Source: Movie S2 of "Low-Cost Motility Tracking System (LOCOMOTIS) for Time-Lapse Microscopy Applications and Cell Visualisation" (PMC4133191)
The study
The authors build a time-lapse system from inexpensive inverted USB digital microscopes, an external LED lamp, a heated chamber and open-source software, and try it on several cell types and assays.

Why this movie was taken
It is one of the cell tracking recordings. It shows MDA-MB-231 human breast cancer epithelial cells, seeded in a 96-well plate in phenol red-free DMEM with 10% serum, grown to about 20-30% confluence and kept at 37°C without a CO2 supply. No chemoattractant or drug was added. The cells are unlabelled and seen by transmitted light from above; there is no fluorescent marker, and grey levels only reflect how cells and background pass light. Single panel, 640 x 480 pixels, one image per minute for 1 hour (60 frames). The stack was converted to 8-bit and stabilised against drift in ImageJ. No clock or scale bar is printed; the paper gives a field width of about 0.99 mm at this setting, so roughly 1.5 µm per pixel.

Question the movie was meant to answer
Can individual cells be seen and followed with this system, and how do they move over an hour?

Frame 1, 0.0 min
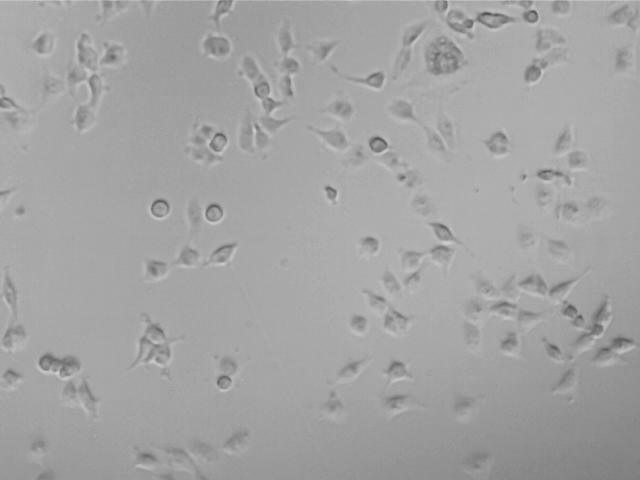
These are human breast cancer cells that have lost much of their epithelial character. From other work, MDA-MB-231 cells have little E-cadherin and crawl mostly as individuals: actin polymerisation driven by Rac and Arp2/3 pushes out a thin leading edge, integrins grip serum proteins adsorbed to the plastic, and myosin II contraction pulls the rear free. With serum everywhere and no attractant gradient, each cell should choose its own direction, so the hour of filming tests spontaneous, undirected motility. The absence of CO2 probably lets the bicarbonate-buffered medium drift alkaline, a mild stress.

At the start the population is sparse and mixed, with ample bare substrate to move into. Many cells are spread and already polarised: some are spindle-shaped, and a teardrop-shaped one in the upper centre trails a long thin process, probably a retraction tail, though one frame cannot tell front from rear. Other cells touch in loose chains and small groups rather than sealing into a sheet. A few are round with sharp, refractile edges, so they are weakly attached, preparing to divide or dying; shape alone cannot decide. One very large, granular body near the top may be a giant, possibly polyploid cell, or a compact clump.

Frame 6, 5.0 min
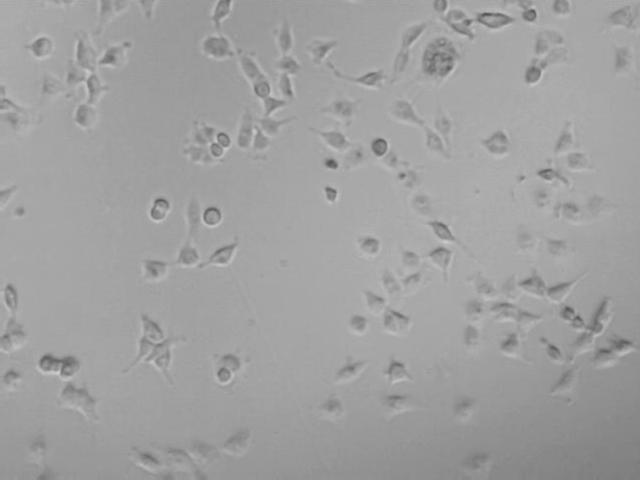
Two of the round cells prove to be in mitosis, because both divide in this interval. The one embedded in the small cluster left of the upper centre splits into two small round daughters by about 2 min. The left member of the isolated round pair stays single to 4 min, when its middle turns pale, then is cleft in two at 5 min. Anaphase signals probably activated RhoA at the equator, where an actin-myosin II ring pinches the cell within minutes. The right-hand partner has not divided.

The spread cells mostly remodel in place. In the four-cell group at lower left the upper cell stretches and others lengthen their processes while contacts hold, suggesting protrusion and contraction against weak attachments. The long-tailed cell flattens and stretches its body away from the tail, favouring that end as its front, though the tail has not released.

A dark body lies against the giant granular cell at 1 min, and at 2 min a similar one sits below the upper-centre cells, about 190 µm away. If they are the same object, this is far too fast for crawling, so it is probably a dead cell or debris carried by the medium and then settling.

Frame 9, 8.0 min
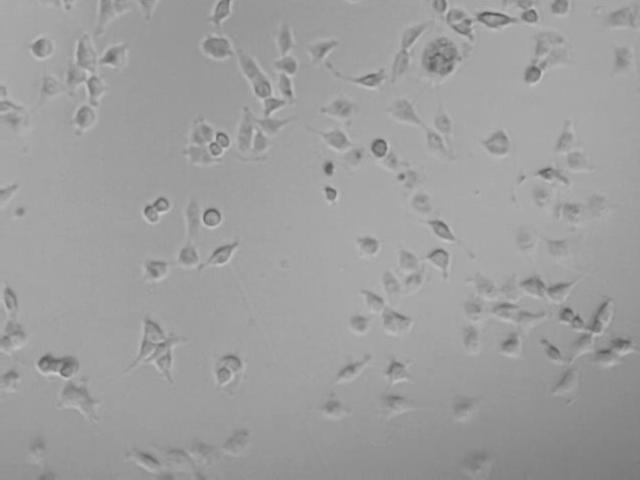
The dividing cell of the isolated pair now completes its physical separation: its cleft has become two round daughters by 6 min, and they sit further apart by 8 min. Continued ring constriction and spindle elongation probably drove this, although a thin midbody bridge could persist below this resolution. Both these daughters and the cluster's earlier pair remain round, so they have not rebuilt broad adhesions. The right-hand neighbour still has not divided.

Other cells remodel their adhesions with little net travel. A cell near the upper-left group withdraws its pointed process and rounds up, which could precede mitosis or be temporary loss of grip. The spindle cell right of centre keeps a thin process with a beaded tip, probably an anchored tail. In the lower-left group, the upper cell stretches but stays attached.

The dark body shifts and reorients while its neighbours hold still, supporting loose, passive material.

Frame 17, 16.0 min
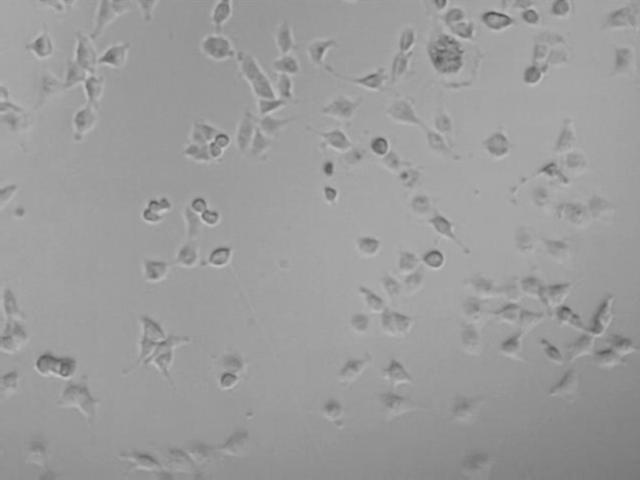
The right-hand round neighbour now divides too, confirming that it was mitotic: it is single at 11 min, elongates at 12 and is two daughters by 13. Anaphase spindle elongation and RhoA-driven furrowing would produce this order. The left pair's daughters lengthen from 12 min and are lobed by 14-16, probably late-division blebbing as the actin cortex relaxes before they spread again.

Two cells lose grip. One below the spindle cell right of centre draws in its pointed lower process and is a sharp-edged sphere by 11-12 min, still touching its neighbour; the spindle-shaped cell below the isolated pairs shortens both ends. Mitotic entry, with adhesion disassembly and cortical tension, is likely for the first, but only division would prove it. The reverse happens in the upper centre, where a sphere at the end of a long flat cell loses its sharp rim from about 8 min and by 13 is part of one flat outline, so it has spread or merged into its neighbour's shape. The rounded cell near the upper-left group extends points again, favouring temporary loss of grip.

The giant granular body now shows a thin, broad margin to its right and lower right. This favours an adherent giant cell extending a lamella over a loose clump, although an underlying cell remains possible.

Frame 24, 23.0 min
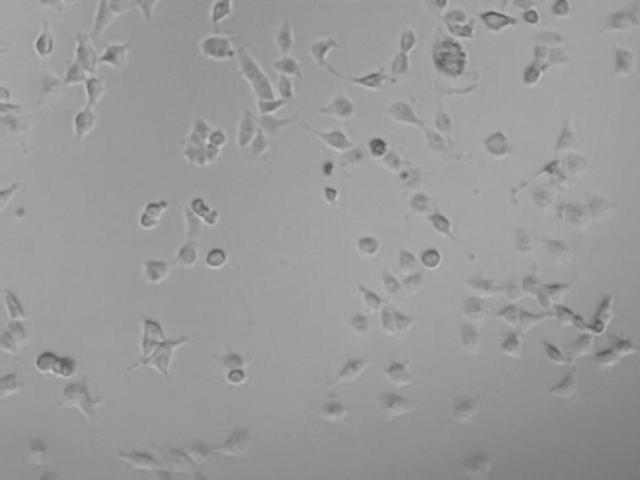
Another cell now completes its release from the plastic and rounds up. The lemon-shaped cell below the divided pairs loses the last of its pointed ends by about 20-21 min and is a sharp-edged sphere at 23 min. Adhesion disassembly and RhoA-driven cortical tension for mitosis are likely, but unproven without division. A faint, straight strand beside it was already there while the cell was spread and looks unchanged, so it is probably a stray fibre or a mark on the plastic rather than a retraction fibre made by rounding. The earlier candidate right of centre stays round and undivided, which fits mitosis awaiting anaphase or simple detachment.

The right pair's daughters become lobed and crowd together by 20-23 min, repeating the left pair's behaviour. This supports post-division blebbing, before either pair has spread. The cluster's daughters look less sharp-edged, perhaps beginning to re-adhere.

The giant cell keeps its broad margin, whose lower edge now shows as a dark, ruffle-like line, consistent with active membrane there. The round cell near the settled dark bodies turns darker and irregular inside from about 20 min. This suggests apoptotic condensation and blebbing, though late mitotic blebbing is possible.

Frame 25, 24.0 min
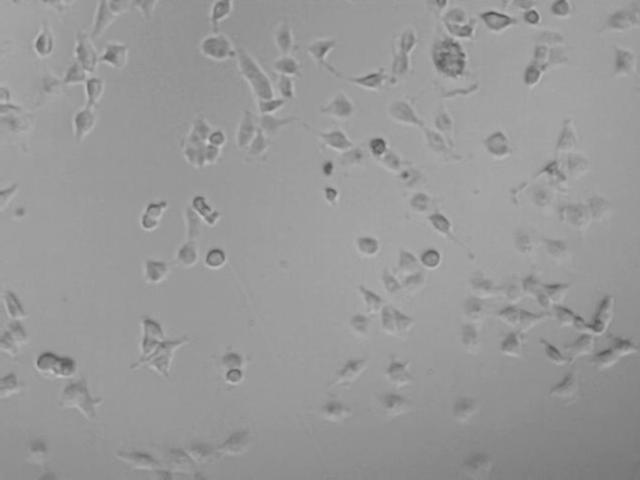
Over this single minute most cells hold their state, as expected for slow mesenchymal crawling, but the four-cell group shows the start of a withdrawal. The tip of its lower-left process turns blunt and draws in by several micrometres, while the opposite, upper-right process keeps its anchorage. Tension from actin and myosin has probably begun to overcome the integrin adhesions at that tip, though one minute cannot show whether the change will last.

The right-hand divided pair also stays active, its lobed outline rearranging slightly while the pair stays in place. Reshaping within a minute fits cortical blebbing, in which pressure pushes out weakly supported membrane before actin and myosin pull it back. The left pair keeps its small side lobe, and neither pair has begun to spread.

The newly rounded cell below them remains a smooth, undivided sphere. The faint strand beside it is unchanged, as a fixed mark or stray fibre would be. The other rounded candidate, right of centre, also has no furrow, so mitosis remains unproven for both.

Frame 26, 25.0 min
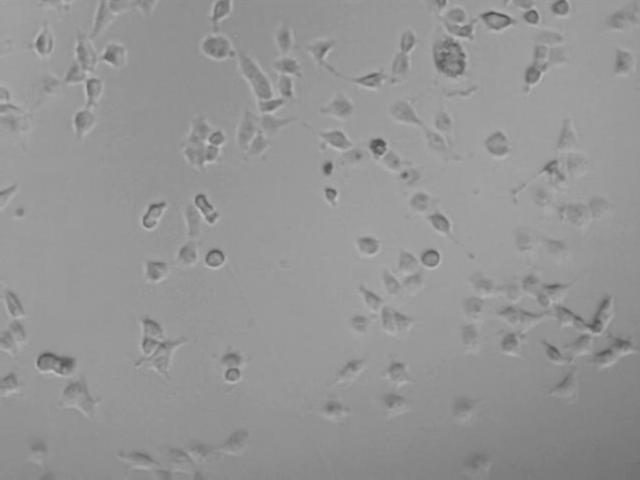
One cell of the four-cell group is now letting go. The lower-left process shortens by roughly another 9 µm and its tip becomes blunter, and at the same time the left-hand cell of the group draws its lower edge up from that process and gains a sharp, curved rim. The upper-right process stays anchored. Selective recoil at one tip probably means that integrin adhesions there gave way under actin-myosin tension. Because the cell body is rounding too, this could be mitotic entry rather than ordinary tail retraction; a partial loss of adhesion can make interphase cells round up in a similar way (PMC10165398).

The two divided pairs also change shape within the minute. The right pair's bumpy outline becomes a straighter rod, and the left pair's waist becomes less distinct. Bleb retraction under a recovering cortex, with daughters pressed together, is the likeliest reading. Furrow regression cannot be excluded, since the boundary between daughters is now hard to resolve, and neither pair has spread.

The rounded cell below them remains undivided. The other round candidate also lacks a furrow.

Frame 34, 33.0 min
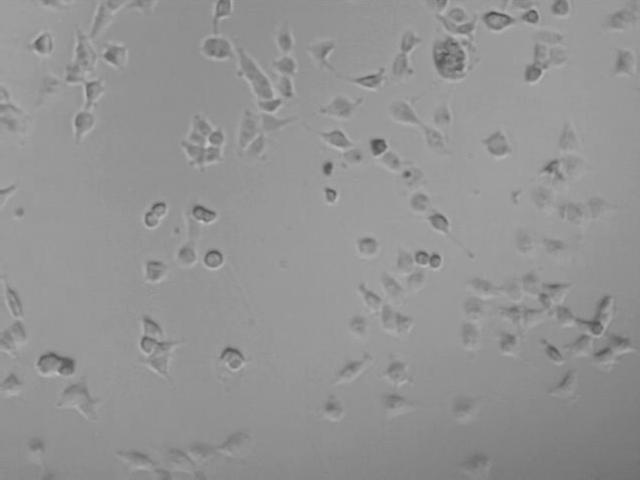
The rounded cell right of centre proves to have been mitotic: it is still single at 29 min, elongates at 30 and is two daughters by 32, about 18 minutes after rounding. Its counterpart below the older pairs stays undivided. A new candidate joins them: the left-hand cell of the four-cell group completes its withdrawal from the lower-left process and is a sharp-edged round body by about 28-30 min, so that process was lost as this cell rounded.

In the left older pair the waist returns, which weakens my furrow-regression alternative. The right pair shortens into one compact body at 28-29 min, then shows two lobes again along a turned axis by 32, probably because poorly attached daughters tipped on end and rolled over. In the central cluster, by contrast, the lower daughter of the first division has flattened, about 25 minutes after separating.

A small round cell further down moves up against its flatter neighbour and by 28-33 min lies within that cell's outline. Simple overlap is likely; entosis (one cell invading another) is possible but unproven.

Near the right edge, a beaded process thins and its beads gather near the far tip, while a faint line still leads back toward the cell, so tail thinning is clearer than breakage.

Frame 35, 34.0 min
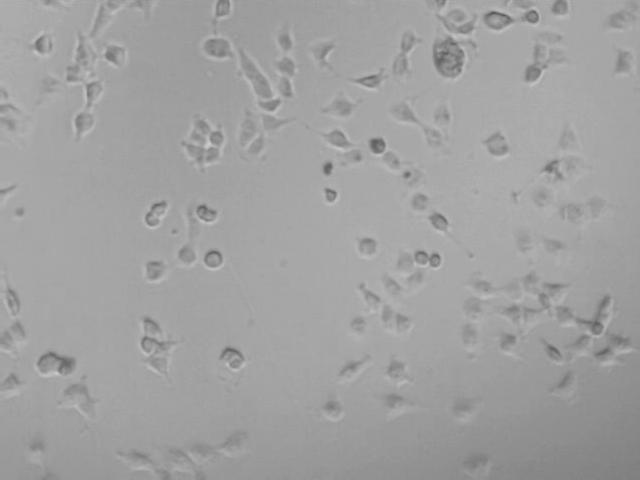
The thin cell process near the right edge still holds. A fine line joins the speck at its tip to the nearby cells, so the speck is probably the end of a persistent, narrow tether, although the whole image brightens in this minute and faint lines are only just resolved.

The older divided pairs keep reshaping without spreading. The right pair's notch deepens and its left daughter stands out more clearly, while the left pair's upper daughter grows a small bulge at its outer end. Cortical blebbing and slight rolling of poorly attached cells explain both, and the clearer boundary further weakens furrow regression.

The newest daughters stay round and touching. Neither the sphere below the older pairs nor the one in the four-cell group has a furrow. The small round cell remains within its neighbour's outline, which does not separate overlap from entosis.

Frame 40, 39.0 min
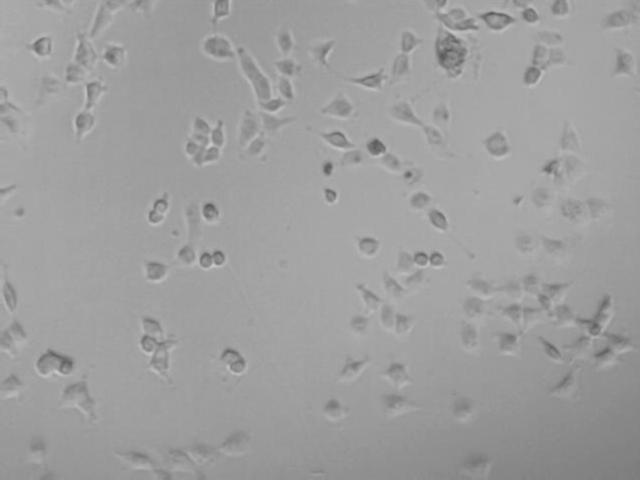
The sphere below the older pairs proves to have been mitotic. It becomes oval at 36 min, lengthens at 37, gains a waist at 38 and is two touching daughters by 39, some 18-19 minutes after it became a sphere. Spindle elongation followed by RhoA-driven ring constriction explains this sequence, much like the division right of centre. The sphere in the four-cell group stays undivided.

In the central cluster, the upper daughter of the first division stretches into a pointed spindle at 36-39 min. It is re-forming adhesions about 35 minutes after division, later than its sister. The older isolated pairs still have not spread: the right one again looks like a single body, probably tipped on end, while the left one keeps a small end bulge.

The dark round cell becomes angular and knobbly again from 35 min, strengthening apoptosis, though unproven. The small round cell lower down now sits at its neighbour's edge, favouring overlap over entosis. The beads at the right edge draw together into one compact speck by 37-39 min as the line to it fades, which fits a distal process collapsing into a remnant, so whether it is still tethered is unsettled.

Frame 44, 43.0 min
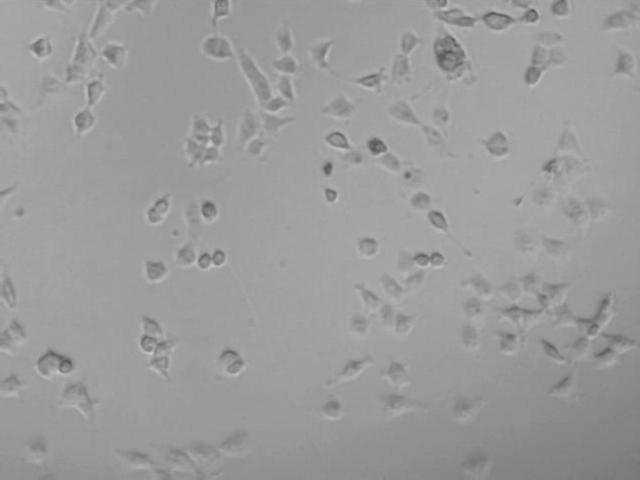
Cells are now trading grip in both directions, some releasing while others re-attach. In the upper-left group, the lower cell shortens the taper at its free lower end and becomes a rounder body, keeping at most a thin link to its neighbour above. The spindle cell left of the dark round cell pulls in its outer process and becomes a sharp-edged teardrop, while the solitary cell above the right-of-centre daughters loses its corner points. Adhesion turnover under myosin tension explains all three. Mitotic entry is possible, but none has divided.

The central cluster does the reverse: its smooth lobes become angular, suggesting renewed adhesion and protrusion. Below centre, one cell lengthens at both ends with little net travel.

The left older pair reabsorbs its end bulge, as a bleb would, and its waist fades again. The newest daughters stay round and touching. The dark cell remains knobbly, still consistent with apoptosis. The small round cell again lies within its neighbour's outline, so my lean toward overlap over entosis was premature.

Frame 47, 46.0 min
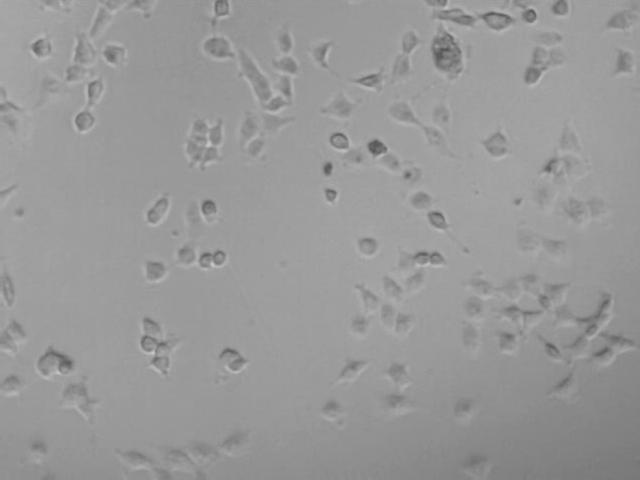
Two of the cells that were losing grip now round up more completely. The teardrop cell beside the dark round cell draws in its remaining point and is a sharp-edged oval by 45-46 min; the lower cell of the upper-left group becomes nearly spherical, keeping at most a short link to its neighbour. Adhesion disassembly with rising RhoA-driven cortical tension fits both. Mitotic entry has gained ground over temporary retraction, given the earlier rounded cells that divided, but neither has a furrow.

The spindle cell right of centre begins to release its tail. Its beaded tip, steady for most of the movie so far, has begun to slide toward the body and moves about 5-6 µm between 43 and 46 min, as expected when rear adhesions slip under myosin tension.

Below centre, the cell that had lengthened at both ends shortens its outer process, so its extension was exploratory and brought little net migration. A neighbour toward the right also loses a side process.

The right-of-centre daughters press together and the outer one develops a small point, perhaps first re-adhesion. The left older pair smooths into a capsule, still unspread. The line to the right-hand speck is glimpsed at 43-44 min, then fades, so a very thin tether may remain.

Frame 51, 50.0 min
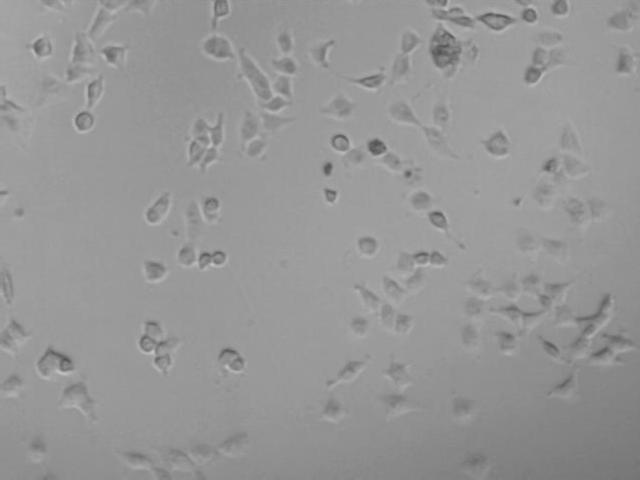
The spindle cell right of centre is retracting its tail: the beaded tip slides about another 11 µm toward the body between 46 and 50 min while the body stays in place. Slipping rear adhesions under actin-myosin tension would do this, the step that normally follows forward movement of a crawling cell.

The giant granular cell protrudes afresh: a pale, lobed margin pushes out from its right side and is clear by 49-50 min, where the margin had been narrow at 45-46. Lamellae or blebs have come and gone here since early in the hour, which supports a living, adherent cell, though an underlying cell remains possible.

A compact cell in the upper-left group draws out points, and the spindle cell below centre re-extends both ends with little net travel. The right-of-centre daughters, about 18 minutes after separation, become flatter and more angular, strengthening the case for early re-adhesion. The inner daughter of the pair below the older ones puts out a small knob, probably a bleb.

The right older pair shows two bodies again, consistent with rolling rather than furrow regression. The two recently rounded cells, and the sphere in the four-cell group, remain unfurrowed. The dark cell becomes smoother and rounder by 50 min, so its knobs were reversible, like blebs, which makes shape weaker evidence for apoptosis than I suggested.

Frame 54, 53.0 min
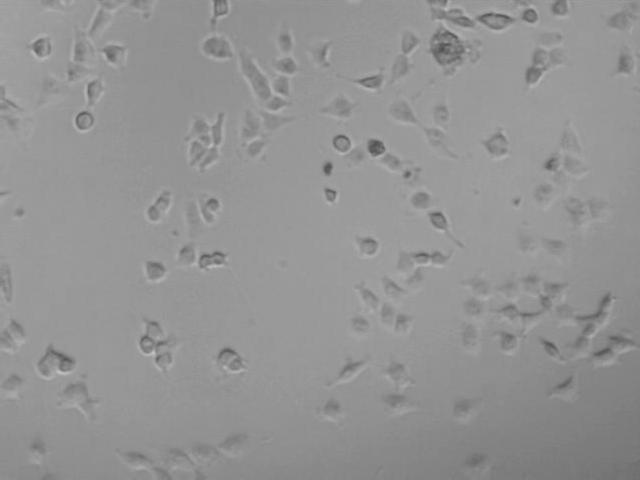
The sphere in the four-cell group, round since about 28 min, now shows a pale band across its middle at 53 min, dark on either side. The same look preceded cleavage of the first isolated cell, so it is probably in anaphase, although no furrow has formed.

Daughters from the two latest divisions reshape in different ways. Right of centre, about 21 minutes after separation, the outer daughter extends a distinct curved point into open substrate by 52-53 min, which strengthens re-adhesion through Rac-driven protrusion and new integrin contacts. The pair below the older divided pairs, about 14 minutes after separation, becomes more lobed with small projections. This resembles the post-division blebbing of the earlier pairs, although early attachment could contribute.

The left older pair regains a clear waist, again arguing against furrow regression, while in the right one a daughter flattens into a curved, elongated body beside the long spread cell as its sister stays round. The solitary cell above the right-of-centre daughters re-extends a corner point. The two recently rounded spheres still lack furrows. The spindle cell's tail retraction stops, its tip now over 20 µm closer than at 41 min.

The dark cell becomes angular again, so its reversible blebbing leaves its fate open. The small cell overlapping its neighbour gains an outer point, but entosis remains undecided.

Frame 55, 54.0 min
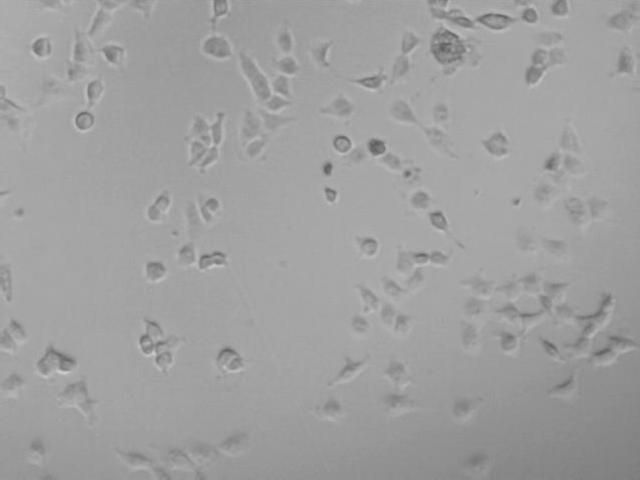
The sphere in the four-cell group left of the lower centre is now dividing. It has lengthened, its two ends are dark, its middle is pale and a shallow waist is forming, as expected when the anaphase spindle elongates and RhoA starts to drive the ring. The boundary is not yet complete.

The daughters of the latest division, below the older pairs, pull most of their small projections back in this minute, leaving a smoother, gently curved outline. Reversal this fast favours blebbing over early attachment: pressure inflates weakly supported membrane, then actin and myosin rebuild the cortex and draw it in.

The spindle cell right of centre holds the tip of its shortened tail still for this minute, so its retraction has paused and the rear has some grip again. Just below it, the outer daughter keeps its curved point, consistent with a developing attachment.

Both recently rounded spheres remain unfurrowed. The crowded cells at lower right keep their contacts and positions, again showing little net migration.

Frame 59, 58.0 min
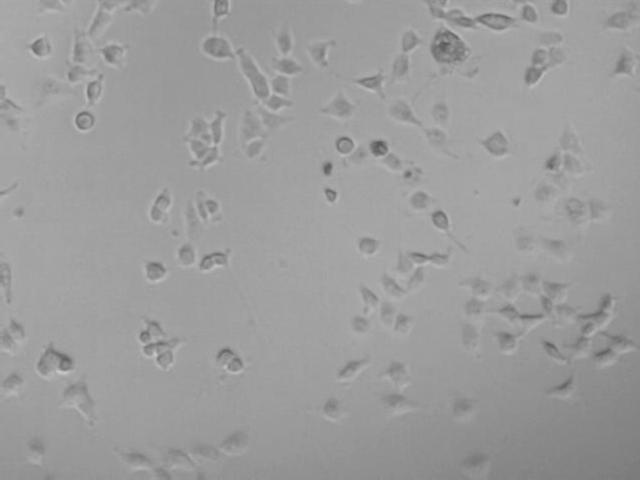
The mitosis in the four-cell group now completes. Two small round daughters lie in the sphere's place by 55 min and are clearly apart by 56, some 27-30 minutes after that cell rounded. RhoA-driven ring constriction would explain this, and the lower daughter is partly hidden by a neighbour's process.

The right-of-centre daughters, about 26 minutes after separation, flatten into a bow-tie with drawn-out points, among the clearest re-adhesion so far. In the right older pair one daughter is now a narrow body lying along the long spread cell, probably attaching beside it, while its sister stays compact. The pair below the older ones also extends a point, which may be early attachment or another brief protrusion.

The spindle cell's tail loses its end bead and lengthens slightly again, so the rear is probing rather than finally released. The long-tailed upper-centre cell broadens the end opposite its tail and sends out a second process from 56 min, again favouring that end as the front. The spindle cell below centre shortens its outer process, and the solitary cell above the bow-tie daughters loses its corner points again, so its re-extension was transient.

The overlapping small cell and its neighbour now look like two bodies side by side, which favours overlap over entosis. Both recently rounded spheres remain unfurrowed.

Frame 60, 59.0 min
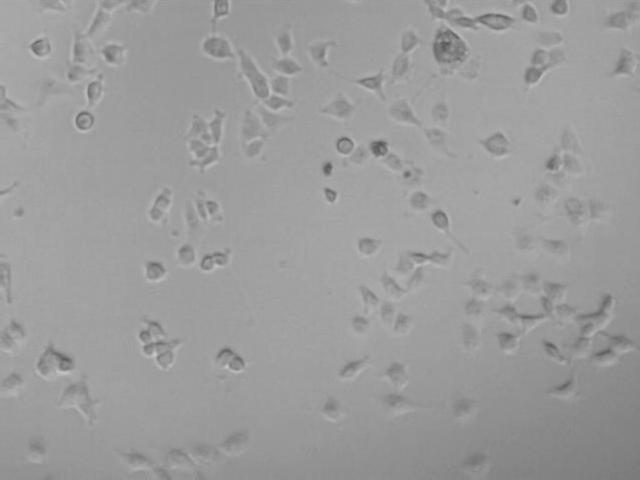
In this last minute the cells mostly remodel their edges in place. The giant granular cell's thin margin fills out into a broader, rounder lobe at its lower right, so protrusion there is still active. Actin-driven spreading or pressure-driven blebbing could do this, and an underlying cell remains possible.

The latest isolated daughters, below the older pairs, become more clearly parted and the inner one rounder, while the outer one keeps its small end knob, so whether that is a bleb or a first attachment is open. The right-of-centre daughters keep their bow-tie shape, supporting re-adhesion. The tail of the spindle cell near them is continuous and still shorter than at 41 min, so it was partly retracted without being lost.

Both recently rounded spheres end undivided, leaving mitosis unproven. The one in the upper-left group has a dark central patch from about 56 min, which would suit condensed chromosomes, though nothing here labels them. Over the hour, adhesion turnover and six apparent divisions produced most of the visible change. Spread cells reached and retracted repeatedly with little net travel, so longer filming would be needed to judge their directional persistence.

